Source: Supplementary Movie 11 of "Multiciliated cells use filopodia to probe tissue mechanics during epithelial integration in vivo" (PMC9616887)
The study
In the embryonic skin of Xenopus laevis, precursors of multiciliated cells (MCCs) start in a deeper layer, move up and join the superficial epithelium of mucus-producing goblet cells. The authors film this in living embryos and combine imaging with a vertex model to ask how an arriving cell and the tissue above it interact mechanically.

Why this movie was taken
To follow the goblet cell junctions overlying one integrating MCC, together with myosin II and the MCC's own actin. No perturbation is described. SF9-3xGFP, an intrabody for non-muscle myosin II A, labels myosin II in the goblet cells; LifeAct-RFP under the α-tubulin promoter labels F-actin in the MCC only. Three panels show the same field: left, composite (myosin II magenta, MCC F-actin green); middle, myosin II alone in a fire colour scale; right, MCC F-actin alone in grey. Live confocal imaging; printed clock 0 to 67 min over 135 frames (about 30 s apart). Scale bar 5 µm.

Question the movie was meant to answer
How do the goblet cell junctions, their myosin II and the F-actin of the MCC beneath them behave over time, and how do they relate to one another?

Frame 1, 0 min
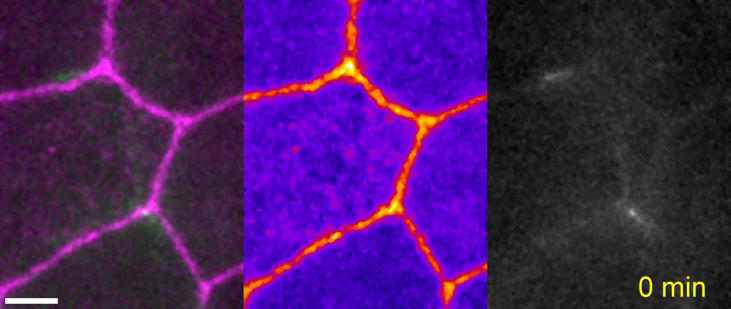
The superficial goblet cells form a sealed sheet, bound by apical junctions whose actomyosin keeps them under tension. Beneath the sheet, an MCC precursor must wedge itself between these cells and open an apical surface of its own without breaking the barrier. Earlier work shows that intercalating MCCs probe the overlying junctions with actin-rich protrusions and usually emerge at vertices, where three or more goblet cells meet. Because SF9-3xGFP reports goblet cell myosin II and LifeAct reports F-actin only in the MCC, the movie can ask whether junction remodelling follows goblet contractility, MCC protrusion, or both.

At the start the goblet sheet is closed. Myosin II lines every junction almost continuously and is richest at several three-cell vertices, with only weak puncta across the apical cortex. The two central junctions, each about 9 µm long, join three vertices in a chain, and the slight bends in some junctions suggest that tension is not uniform. The MCC already reaches the junctional level: its F-actin concentrates at the lowest vertex of this chain, with faint arms nearby, and in a separate streak along a junction beside the uppermost one. These are probably protrusion tips gripping the junctions from below. The MCC has no apical surface yet, and one frame cannot show whether it is pulling.

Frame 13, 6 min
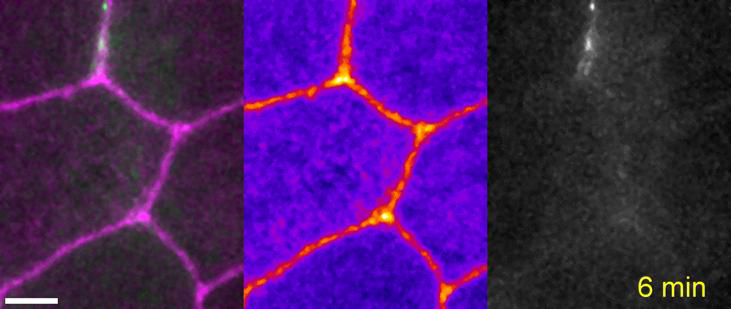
The MCC is probing the goblet sheet from below, building and dismantling F-actin protrusions within a minute or two. Its F-actin at the lowest vertex of the chain disperses within the first minute, while the streak beside the uppermost vertex strengthens, then fades by 3 min. A new streak next forms under a goblet cell, just off the lower central junction, and shortens toward the lowest vertex before it too is lost. By 5–6 min F-actin lines the junction leading away from the uppermost vertex. This turnover corrects my earlier picture of gripping tips: these contacts are brief.

The goblet network hardly responds. Both central junctions keep their length and no apical opening appears. The kinked junction beside the first streak straightens after that F-actin fades, so the protrusion may have been deforming it locally, though goblet tension could do the same. Myosin II stays junctional, with no lasting build-up following each contact.

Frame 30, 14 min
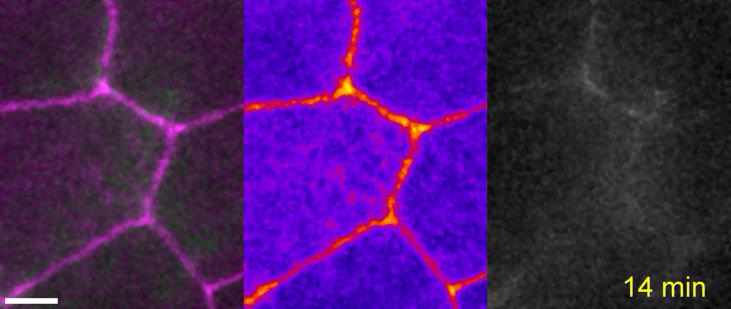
The goblet sheet begins to yield at one place: the upper central junction shortens from about 9 to just under 8 µm, mostly between 10 and 12 min, while the lower central junction keeps its length. This is selective shortening, not uniform contraction of the sheet, although it may still reverse.

Meanwhile the MCC continues to probe. It loses the strong streak above the uppermost vertex by 7 min, then repeatedly builds weaker F-actin arms around that vertex. One of these flares at 10.5–11 min, as the steepest shortening begins, and short arms reach along the upper junction at 9.5 and 12 min. F-actin appears briefly near the middle vertex at 11 min, and by 14 min it lies along the shortening junction, reaching toward that middle vertex. The MCC could therefore be pulling at the uppermost vertex during the step, but its contacts are faint and similar ones come and go without shortening.

Goblet myosin II holds its level at the middle-vertex end of the shortening junction while the end nearer the uppermost vertex, the lowest vertex and the outer junctions dim. Goblet contractility probably contributes, but this is retention rather than a clear gain, so it cannot assign cause. No apical opening has formed.

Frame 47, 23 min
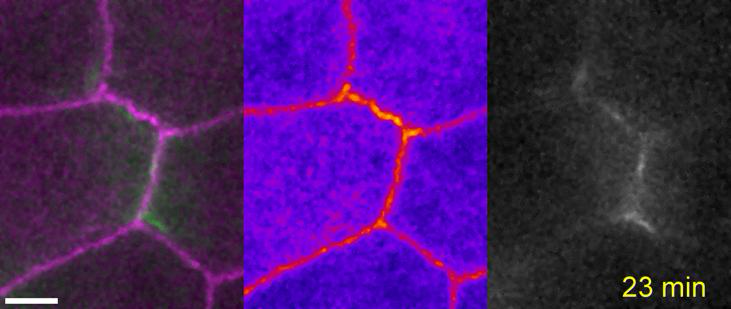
The goblet sheet keeps giving way at the same place: the upper central junction shortens from about 7.7 µm at 16 min to just under 7 µm, while the lower one stays near 9 µm, so the earlier shortening was not a passing fluctuation.

The MCC now works all three vertices in turn. Its F-actin flares around the uppermost vertex and along half of the shortening junction at 16 min, appears at the lowest vertex by 17 min, at the middle vertex at 20 min and along the lower junction at 21 min. That junction barely responds, so F-actin contact alone does not dictate contraction.

Goblet myosin II redistributes from about 20 min, after the strongest flare: it rises modestly along the middle of the upper junction while it falls at the uppermost vertex and on the side junction leading away from the middle vertex. The upper junction becomes wavy by 21 min, its path about 0.3 µm longer than the straight distance, so its vertices are probably approaching faster than its membrane is removed. The MCC probably draws them together from below while goblet myosin II reinforces the shortening, but uneven myosin contraction could also kink it. No apical opening is visible.

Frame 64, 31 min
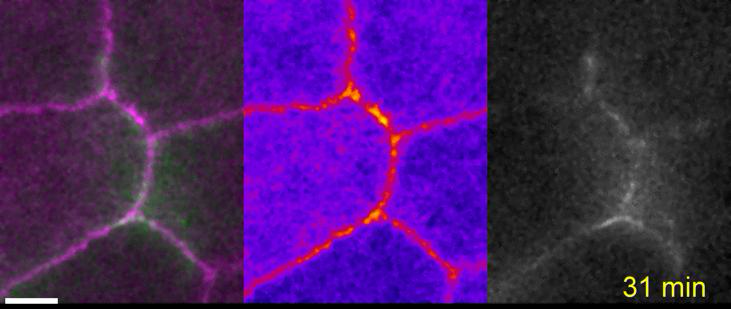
The MCC now appears to be drawing in the whole chain of goblet vertices, because the lower central junction has joined the shortening. It falls from about 9 µm to about 7 µm by 28 min, then gives back part of this, ending near 7.7 µm. The upper junction creeps down to just over 6 µm and loses part of its waviness, so its slack is probably being removed.

The lower junction shortens while MCC F-actin occupies it and its end vertices. A strong streak builds along the junction leading away from the lowest vertex at 26 min and is gone by 28 min. The partial re-lengthening begins as F-actin along the lower junction fades, consistent with intermittent pulling. Yet F-actin flares at the lowest vertex at that same moment, at 29 min, so a strong contact there does not by itself hold the junction short; goblet elasticity could also contribute. My earlier view that this junction barely responds held only until 23 min. Diffuse MCC F-actin also spreads beneath the goblet cell across the lower junction, toward which that junction bows, so the MCC may be leaning that way.

Goblet myosin II stays highest on the upper junction. It rises at the lowest vertex only from 29.5–31 min, after the main shortening and during the give-back, suggesting a response to stretch or reinforcement rather than initiation. By then MCC F-actin arches across that vertex, but no opening has formed.

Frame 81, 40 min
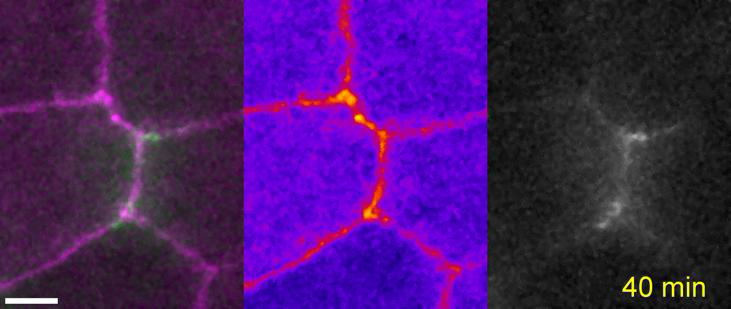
The upper goblet junction collapses in one step, from just over 6 µm to just over 5 µm between 33 and 36 min, and then holds, while the lower one stays between 7.5 and 8 µm. The upper junction kinks again at 38–40 min although its vertices are no longer approaching, so the kink probably reflects uneven contraction or slack left by the step rather than continued closing.

The MCC makes its strongest flare of this interval at the lowest vertex at 33 min, as a streak up the lower junction with arms along the two adjoining junctions, and dismantles most of it by 36 min. The lower junction does not lastingly shorten, so an intense protrusion alone is not enough. F-actin then moves to the middle vertex and its side junction at 37–40 min, and a smaller patch returns at the lowest vertex.

Goblet myosin II fills the upper junction and is densest at 35–37 min, as the step finishes, then gathers into foci within it and at the uppermost vertex. MCC F-actin is weak there, so goblet contractility probably drives much of this shortening, though some of the density could come from the junction shrinking around its myosin. At the lowest vertex, myosin II strengthens only after the flare, again suggesting a goblet response. No opening is visible.

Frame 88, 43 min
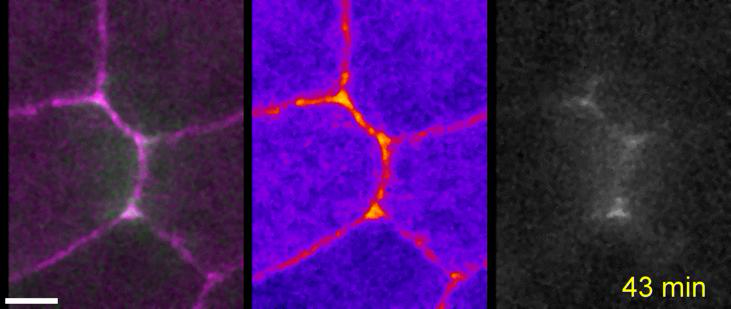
The goblet network shifts its contraction from the upper central junction to the lower one. The upper junction straightens and relaxes from about 5 to roughly 5.5 µm, so part of the collapse I described by 40 min was reversible. The lower junction holds near 7.5 µm until about 42 min, then shortens to just under 7 µm as its two vertices approach. The chain therefore hardly shortens overall, perhaps because the middle vertex is in a tug-of-war between its neighbours.

The MCC flares at the middle vertex at 41 min. At the lowest vertex it condenses a streak on the adjoining junction into a compact triangular patch by 42–43 min, as shortening begins. It also extends a brief arm beside the uppermost vertex, ending with F-actin at all three.

Goblet myosin II spreads from foci along the upper junction even as it relaxes, so myosin enrichment alone does not ensure shortening. Myosin II also builds at the lowest vertex alongside F-actin, so MCC pulling and goblet contraction may act together there. No opening is resolved.

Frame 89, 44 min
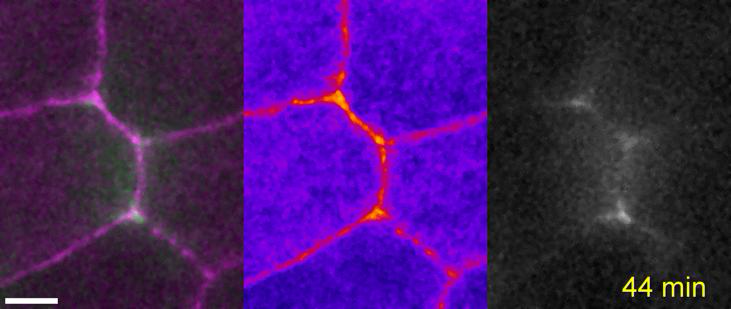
The goblet chain holds its shortened state over this minute. The lower central junction stays just under 7 µm, so its recent contraction has not recoiled. The upper one remains near 5.5–6 µm, still relaxed from its 40 min minimum. The lower junction's bow flattens, which could mean tension is taking up slack, although a small sideways shift of its end vertices would also straighten it.

The MCC keeps its strongest F-actin at the lowest vertex, but remodels the compact triangle into a brighter tip with short arms along the two outer junctions. At the uppermost vertex it withdraws one arm, leaving a streak, while F-actin at the middle vertex weakens. The lowest vertex shifts slightly toward the junction leading away from the chain, where one arm lies. The MCC may be redirecting its pull, but the shift is too small to be sure.

Goblet myosin II stays high on the upper junction without shortening it further, and becomes more beaded on that outer junction. No opening is visible.

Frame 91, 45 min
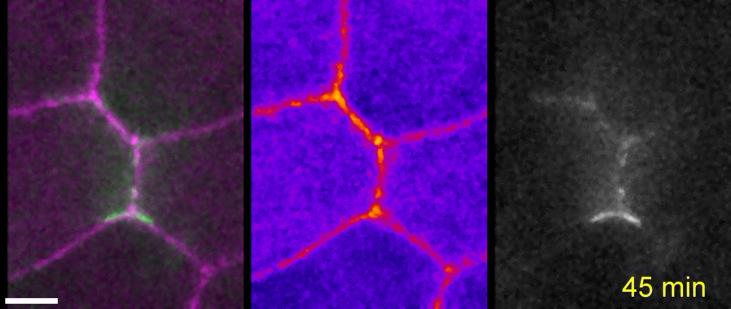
The MCC commits most of its F-actin to the lowest vertex, turning the bright tip and its short arms into a broader grip. Within about half a minute the arms brighten along both outer junctions, and by 45 min they join into a continuous arc nearly 5 µm across beneath the vertex. The MCC may be spreading its hold over more of the junction to distribute its pull. The arc could also be an early cortical rim, but it follows the existing junctions and no opening is visible.

The goblet network barely responds: the lower central junction stays near 6.5–7 µm and the upper near 5.5–6 µm. Myosin II remains weak along the arc's arms, so MCC F-actin can assemble there without matching goblet myosin. Instead, goblet myosin II condenses at the middle vertex and into foci near both ends of the lower junction, where thinner MCC F-actin also lies. These sites could prime further contraction. The beading on the outer junction has smoothed, so it was transient.

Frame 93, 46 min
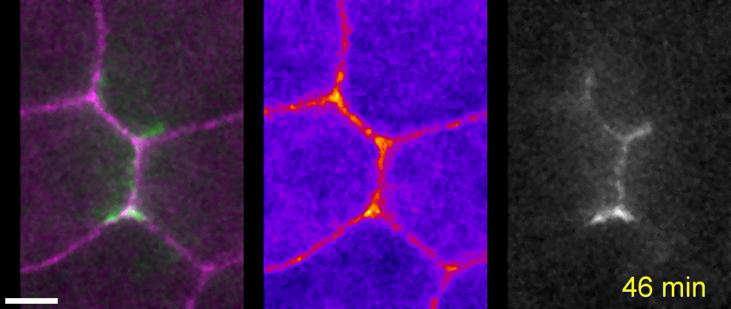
The MCC spreads its probing back over the whole chain while keeping its main hold on the lowest vertex. Within about a minute it extends a new F-actin arm, roughly 2.5 µm long, from the middle vertex. The arm diverges slightly from the side junction, so it probably pushes beneath the neighbouring goblet cell's apical surface rather than lining the junction. At the uppermost vertex the MCC swaps its arm along the side junction for a fainter streak along the junction leading away from the chain. At the lowest vertex it remodels the smooth arc into a thicker, peaked cap, which weakens my idea of an early cortical rim.

The goblet junctions hold at just under 6 µm and about 6.5 µm, so this regripping brings no immediate shortening. Goblet myosin II broadens at the middle and lowest vertices, beside the strongest F-actin, while the upper junction becomes patchier. This could be local reinforcement of the gripped vertices, but the simultaneous changes do not show which leads. No opening is visible.

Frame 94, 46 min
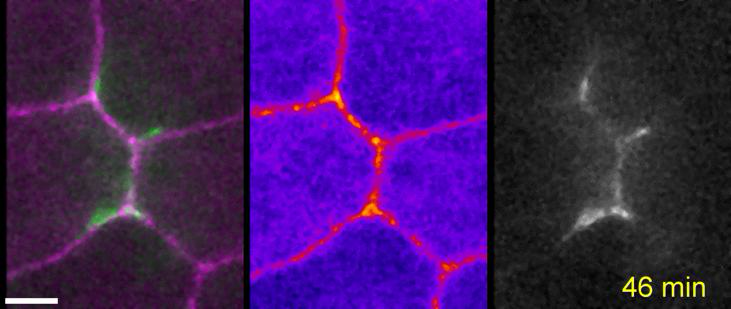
The MCC skews its grip on the lowest vertex to one side. Within about half a minute its roughly symmetrical cap extends one arm into a broad, tapering wedge about 4 µm long, while the opposite arm thins and shortens. The wedge fills the angle beneath one goblet cell flanking the chain rather than just lining the junction, so it is probably a sheet-like protrusion spreading under that cell's apical surface. The arm at the middle vertex thins, with its brightest F-actin now at its tip, and the streak beside the uppermost vertex sharpens.

The goblet junctions essentially hold at about 5.5 and 6.5 µm, so the new wedge has not yet produced measurable shortening. Goblet myosin II shrinks from a broad patch to a small focus at the middle vertex, making the broadening I noted there transient, and becomes beaded along the lower junction. It also beads on the outer junction opposite the wedge, again showing that goblet myosin does not simply mirror MCC F-actin. No opening is visible.

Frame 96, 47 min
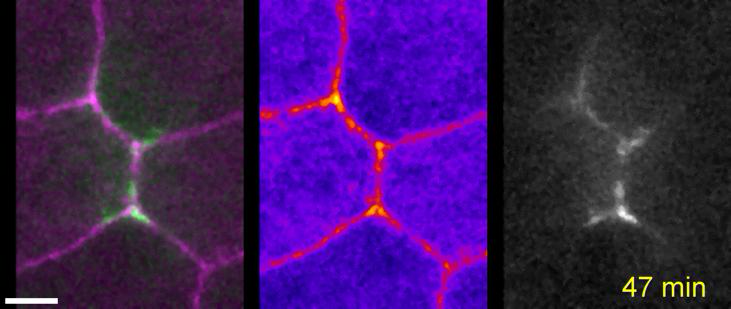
The MCC abandons its one-sided wedge and pulls its F-actin back toward the lowest vertex. Over about a minute the wedge breaks into a compact patch and then a thin arm, so it was a short-lived probe rather than a lasting foothold. The opposite arm then becomes the brightest, and a new streak about 2 µm long appears on the lower central junction. At the middle vertex, the arm first lengthens along the side junction, then shortens and frays close to the vertex, while faint F-actin now lines the upper junction.

The goblet network shifts slightly in step: the lower junction shortens from about 6.5 to just over 6 µm, while the upper lengthens by a similar amount to about 6 µm. The middle vertex therefore moves toward the lowest one, continuing the suspected tug-of-war. Goblet myosin II also concentrates at the middle vertex and adjacent lower junction, before the new streak appears, so goblet contraction may have helped start this shift. No opening is visible.

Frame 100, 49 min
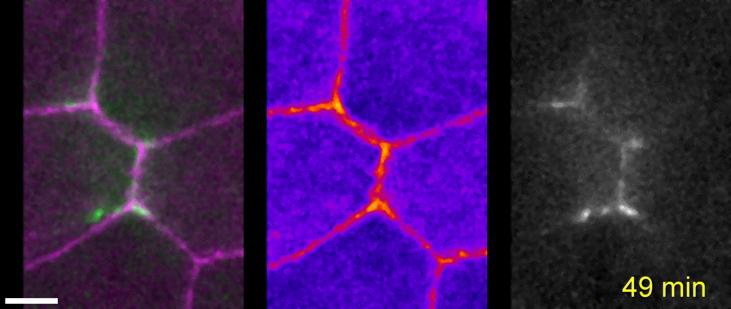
The MCC and the overlying goblet cells now act together on the lower central junction, which shortens from about 6 to 5.5 µm, mostly by 48–49 min. Within the first half-minute the MCC extends its short streak into a thin F-actin line joining the middle and lowest vertices, while goblet myosin II fills gaps along the same junction. Pulling from below and goblet contraction probably combine here, but they appear too closely in time to say which leads. The upper junction stays near 6 µm even as its MCC F-actin fades, so the chain shortens overall this time rather than trading length between its halves.

The MCC keeps searching sideways. Its middle-vertex arm flares, collapses and partly returns. By 49 min it has formed a compact F-actin focus a few micrometres from the lowest vertex and off the junction, probably a protrusion tip under the flanking goblet cell. At the uppermost vertex it builds a streak along the side junction, where goblet myosin II had already become more continuous, so myosin need not follow MCC contact. No opening is visible.

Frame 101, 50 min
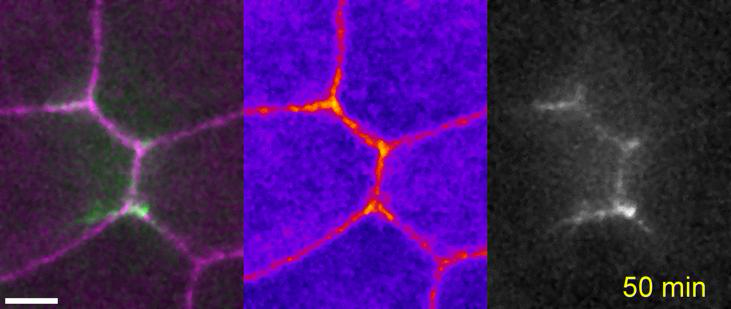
The MCC turns its sideways probe back into a grip on the lowest vertex. The compact focus under the flanking goblet cell disperses within about half a minute into a frayed F-actin arm that runs back to the vertex. Meanwhile a bright patch builds just past the vertex, at the start of the opposite outer junction. The focus was therefore another short-lived tip. The MCC also lets the line along the lower central junction become weaker and broken, while faint F-actin reappears along the upper junction and the streak beside the uppermost vertex persists.

The goblet junctions hold to within a few tenths of a micrometre, at about 6 and just over 6.5 µm. Both lengthen slightly, which is close to the limit of measurement, so the recent shortening may be held or may be starting to slip. Goblet myosin II also thins along the lower junction while strengthening at the middle vertex. At the lowest vertex myosin II now extends onto the outer junction beside the bright F-actin, consistent with local coupling but not showing which leads. No opening is visible.

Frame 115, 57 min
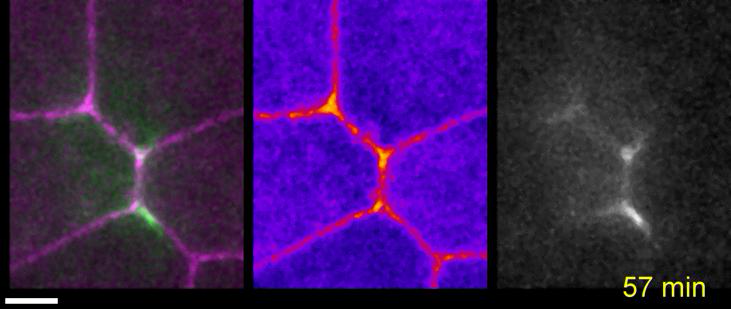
The MCC concentrates its hold on the lower half of the chain, and the goblet junction there first slips back, then shortens further. The lower central junction re-lengthens from about 6 to about 6.5 µm by 52–53 min, so its earlier shortening was not yet locked in. It then falls from just over 6 µm at 54 min to just over 5 µm. The upper junction stays near 6.7 µm, so the shortening is confined to the lower half of the chain.

Before this step the MCC loses its streak beside the uppermost vertex, leaving diffuse F-actin. It builds a forked grip at the middle vertex by 53 min, which brightens further during the step, and a clearer F-actin line to the lowest vertex by 54 min. Goblet myosin II peaks at the middle vertex at 53–54 min, while the junction is still long; the vertex and the junction's midspan both lose myosin as it shortens. Pulling from below therefore fits this step better than local goblet contraction, though goblet contraction elsewhere is not excluded.

At the lowest vertex, two flanking myosin foci merge into one by 56 min, and the MCC then extends a strong arm along the outer junction. Diffuse MCC F-actin now lies mainly beneath the goblet cell that borders both central junctions. That cell's apical cortical myosin has dropped below that of the cell across the lower junction, reversing their order before 40 min. The MCC may be pressing up against this cell's apex, though a change in focus could contribute. No opening is visible.

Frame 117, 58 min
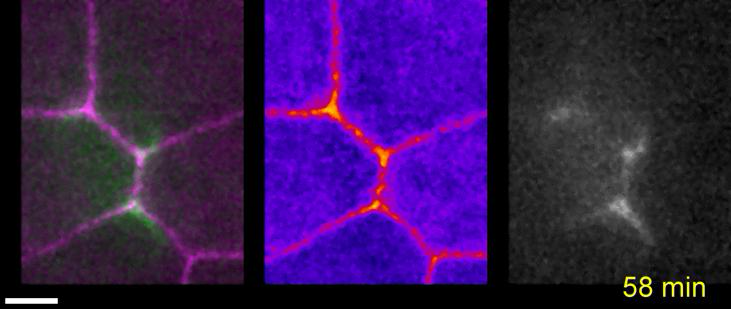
The MCC relaxes its one-sided hold on the lowest vertex and redistributes its F-actin, while the goblet junctions keep the length they recently lost. Over about a minute the strong arm along the outer junction weakens: it first thins and extends its tip as F-actin builds at the vertex, leaving by 58 min a patch centred there with a dimmer, tapering arm. At the middle vertex the compact focus opens into a fork, whose arm along the side junction brightens. At the uppermost vertex the diffuse F-actin disperses, then a patch forms just along its side junction, so the MCC has not abandoned that end.

The lower central junction stays at about 5 µm and the upper near 6.7 µm, so the shortening does not depend moment to moment on that strong arm. Goblet myosin II stays high at the middle and lowest vertices and gathers into a new focus within the lower junction, near its lowest vertex. This could help hold or resume contraction, but one focus may be transient. No opening is visible.

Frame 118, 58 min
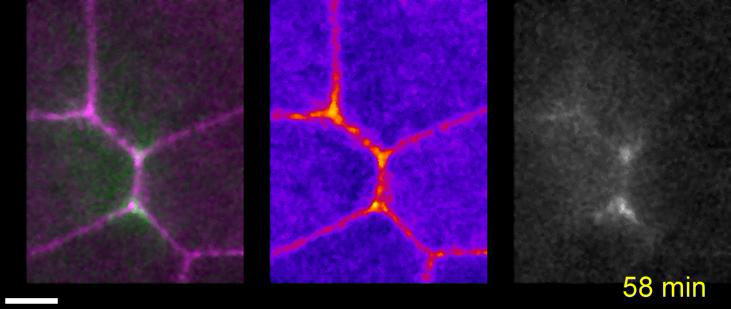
The MCC draws its F-actin back toward the goblet vertices, replacing its lopsided grip with shorter, more balanced contacts. Within about half a minute the tapering arm along the outer junction shortens and dims, while the patch at the lowest vertex becomes a peaked cap with a short arm on each side. The fork at the middle vertex contracts to a compact focus, and the patch near the uppermost vertex spreads into a faint streak along its side junction.

The goblet junctions hold at about 5 and near 6.5 µm, again showing that the shortened state does not need the long arm. Goblet myosin II brightens at the lowest vertex as two close foci flanking its tip, while the focus within the lower junction persists but weakens. A faint myosin strand also lies beside that junction's lower end. The paired foci could mean the vertex is beginning to separate, but similar foci merged by 56 min, and no opening is resolved.

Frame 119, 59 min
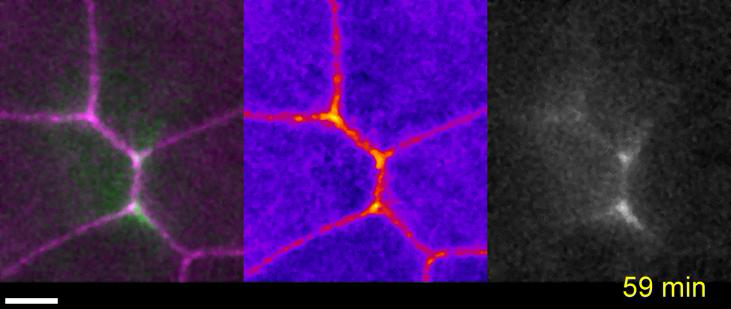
The MCC tilts its hold on the lowest vertex to one side again. Its balanced cap loses the arm along one outer junction and strengthens the other, a streak about 2–2.5 µm long pointing toward the next three-cell vertex outside the chain. A thin F-actin line also links the lowest and middle vertices more clearly, while the middle focus shrinks and only diffuse F-actin remains near the uppermost vertex. The balanced grip was therefore another passing state.

The upper central goblet junction shortens slightly, from about 6.4 to just over 6 µm. The lower one stays at about 5 µm, so the chain tightens without the middle vertex simply trading length between its halves. With little MCC F-actin at the uppermost vertex, goblet myosin II, still high along the upper junction, is the likelier driver, though the change is small. Myosin II also broadens at the middle vertex. At the lowest vertex its paired foci merge again, weakening my suggestion that the vertex was starting to separate. No opening is visible.

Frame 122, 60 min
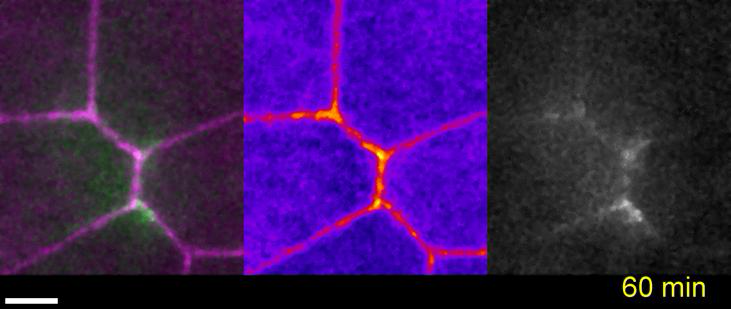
The MCC loosens its compact grips and re-engages all three vertices, while goblet myosin II fills in along the lower central junction. At the middle vertex the F-actin focus opens into a short fork with an arm along the side junction. At the lowest vertex the streak lengthens, then retracts by 60 min into a shorter, lumpy patch displaced onto the same outer junction. F-actin lines both central junctions more clearly partway through, then fades, and small patches return at the uppermost vertex and its side junction, so that end had only been released briefly.

Goblet myosin II becomes more continuous between the middle and lowest vertices, rising by about a fifth, and extends from the middle vertex into the upper junction. A small myosin focus also appears on the outer junction near the displaced F-actin, consistent with local coupling. Yet the junctions essentially hold, at just under 5 and just over 6 µm, so the added myosin may be maintaining tension against neighbouring pulls rather than producing shortening. No opening is visible.

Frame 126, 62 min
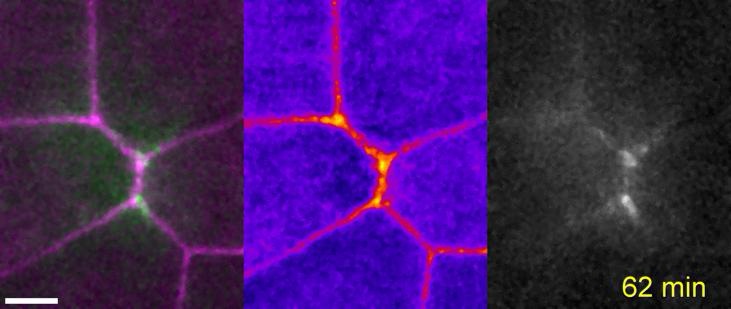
The goblet junction between the middle and lowest vertices contracts again, shortening steadily from just under 5 to just over 4 µm over about a minute and a half. The upper junction ends just under 6 µm, so the whole chain tightens. This contraction follows the filling-in of goblet myosin II, so that myosin may have been building force rather than only holding tension, as I suggested at 60 min.

The MCC meanwhile concentrates F-actin at the two approaching vertices. A clearer line joins them by 61 min, the lumpy patch condenses into a short bar at the lowest vertex, and the middle fork becomes a compact focus. The patches at the uppermost vertex disperse. Pulling from below and goblet contraction probably combine here.

Goblet myosin II broadens at the middle vertex and down the shortening junction. At the lowest vertex it briefly outlines a tiny gap beside the F-actin bar, possibly an early separation, but this is at the resolution limit and does not widen, so no opening is established.

